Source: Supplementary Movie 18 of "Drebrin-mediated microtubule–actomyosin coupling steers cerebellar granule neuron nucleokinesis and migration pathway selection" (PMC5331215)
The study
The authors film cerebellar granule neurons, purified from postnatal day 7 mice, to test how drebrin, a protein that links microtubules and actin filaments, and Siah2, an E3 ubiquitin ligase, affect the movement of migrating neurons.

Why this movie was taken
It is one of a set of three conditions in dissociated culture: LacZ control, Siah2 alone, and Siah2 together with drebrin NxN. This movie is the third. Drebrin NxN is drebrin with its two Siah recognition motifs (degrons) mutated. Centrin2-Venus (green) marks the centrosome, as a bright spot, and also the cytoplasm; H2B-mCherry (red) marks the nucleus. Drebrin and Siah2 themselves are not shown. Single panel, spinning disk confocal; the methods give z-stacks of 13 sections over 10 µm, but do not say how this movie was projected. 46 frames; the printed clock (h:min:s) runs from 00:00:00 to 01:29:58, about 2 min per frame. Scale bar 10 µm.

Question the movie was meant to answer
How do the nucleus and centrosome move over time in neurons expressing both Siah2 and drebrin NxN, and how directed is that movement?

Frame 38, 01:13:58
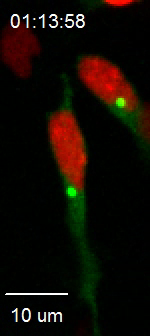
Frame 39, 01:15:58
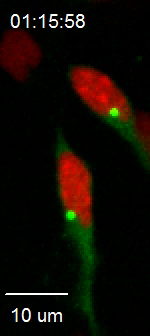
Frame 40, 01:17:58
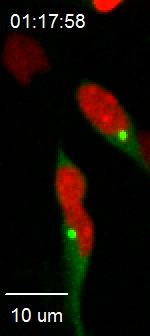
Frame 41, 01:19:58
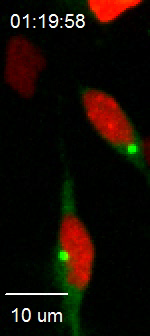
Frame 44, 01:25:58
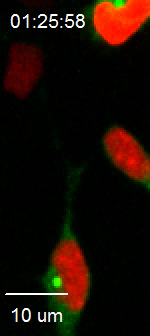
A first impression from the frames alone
The nucleus becomes an hourglass for one frame, then recovers, with no visible obstacle. Seen: the H2B-labelled nucleus is an intact spindle at 01:15:58. At 01:17:58 it has two lobes with a waist indented from both sides, and its front advances more than its rear. By 01:19:58 the rear has caught up (about 8 µm against 5.4 µm for the front) and the waist is gone. The centrosome lies beside the front lobe, a few micrometres ahead of the waist. Known: migrating nuclei pinch when they pass through narrow spaces, and actomyosin can squeeze or pull a nucleus. Inference: no obstacle is visible in this sparse culture, so the waist may come from the cell itself, either a cortical ring the nucleus passes through or two separately pulled halves. Front-first stretch followed by fast rear recovery looks like stored strain being released.

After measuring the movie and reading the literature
Moving nucleus looks pinched in one frame
In one frame of one migrating brain cell, the nucleus becomes a lopsided hourglass where the whole cell is narrow, and two minutes later its rear has caught up and it is rounded again; the cause cannot be told from this movie.

What is seen is one event: 1 of 46 frames, in one cell, and before 1 of its 5 fastest moves. The cause is untested. The movie has no actin, myosin or neighbour label, no depth view and two minutes between frames, so the tests that separate the explanations cannot be run here.

In its last long step the nucleus goes from a spindle (01:15:58) to a two-lobed shape (01:17:58) and back (01:19:58). Solidity falls and recovers (0.948, 0.875, 0.943) and length rises from 12.0 to 15.8 µm. Area and H2B signal are conserved and the frame is not a blend, so it is a real shape. The reported advances are right: front 4.7 then 5.3 µm, rear 2.1 then 8.2 µm (edges).

The wording needs trimming. The indentation is mainly on the right (1.1 against 0.3 µm), and the waist (3.2 µm) is far narrower than the rear lobe (4.7 µm) but hardly narrower than the front (3.6 µm). Length is not exceptional for this cell (15.0 µm in frame 6), and an automatic waist score ties frame 6 with frame 40.

The cell itself is necked at the waist: 3.4 µm, with 5.2 µm on either side, where the process was 3.1-3.7 µm wide before the nucleus arrived. That favours ordinary squeezing of a soft nucleus through a narrow part of the cell, about even odds. It is not clean: the same place was 4.7 µm wide in frame 39 and then narrowed again, which a rigid passive neck would not do. That leaves room for local contraction, or for an unlabelled neighbour pressing from the right in a culture plated to favour glial attachment. A twist in depth is also open. Stored strain is not needed to explain the fast rear, nor excluded.

The exact event was found in 0 of 5 other movies. Bent or lobed nuclei occur in 3 of 5 (LacZ; Siah2; EB3M) and not in control shRNA or EB1M. With one or a few cells each, this gives no rate, but nothing ties the shape to drebrin NxN.

The source paper measures position and direction; Fig. 8c samples 70 and 84 min and skips this frame, and no passage returned mentions nuclear waists. The nearest opened work is a review describing extensive deformation and squeezing of migrating neuronal nuclei (PMC7080992). What is left as new is one more example, of unknown cause.

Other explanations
1. Unlabelled external object pressing on the right (about 19%). For: one-sided deep notch (1.1 vs 0.3 µm); plating favours attachment to glial processes; labelled neurites cross nuclei in LacZ; re-narrowing between frames 39 and 40. Against: no labelled object in the notch, which says nothing on unlabelled ones.

2. Bend, fold or twist seen in projection (about 13%). For: S-like outline, lobes offset. Against: medial-axis width, which follows an in-plane bend, still falls to 3.2 µm. A twist in z is untested.

3. Active contractile cortical ring (about 12%). For: cell and nucleus necked together and the place re-narrowed, 4.7 to 3.4 µm, between frames 39 and 40. Against: left side barely indented; the neck is no narrower than the process was earlier; no waist in four other fast steps; a review says F-actin does not accumulate at the nuclear rear in granule cells. Untested: no actin or myosin label.

4. Indentation by the centrosome and nearby cytoplasm (about 5%). Fits the left-front notch and the kidney-shaped nuclei in EB3M and Siah2. Against: the main notch is on the other side, about 4 µm behind.

5. Blended frame or motion during the stack (about 1%). Area and signal conserved, blend fit poor.

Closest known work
NEAREST, OPENED: PMC7080992 (review): migrating neuronal nuclei deform extensively in tissue constrictions and may be squeezed by cortical actomyosin; young neurons have very low lamin A/C. Same: soft neuronal nucleus deforming as it moves. Left as new: only one such shape in an apparently open culture, of unknown cause.

PMC7490296 (review, opened): nuclear squeezing by rear actomyosin in interneurons (citing Martini and Valdeolmillos 2010); not seen as rear F-actin in granule cells. Same: squeezing during nucleokinesis. Differs: cell type and position.

PMC4289176 (opened): same laboratory, granule neurons; actomyosin needed for Golgi and nuclear movement; no waist in passages returned.

PMC11310688 (opened): Nesprin-2 and motors in granule cell nuclear migration; no waist in passages returned.

Not opened: Wu et al. 2018 and Martini and Valdeolmillos 2010 (known only through the reviews); PMC4796365 and PMC11338266 (search results), non-neuronal nuclei in imposed constrictions.

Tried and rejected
Blending or doubling: rejected. Threshold artefact: main notch stable at thresholds 50-100. Simple in-plane bend: weakened by medial-axis width. Length as proof: rejected, other frames reach 15.0 µm. Automatic waist index as proof: rejected, frame 6 ties with frame 40 and values in s17 and in main frame 19 are inflated by overlaps or the printed clock. Link to drebrin NxN: not supported, since lobed nuclei occur in LacZ, Siah2 and EB3M. Rigid passive neck: weakened by its being wider in frame 39. Drift measurement: failed for lack of a fixed mark. Elastic strain release: untestable at 2 min sampling.

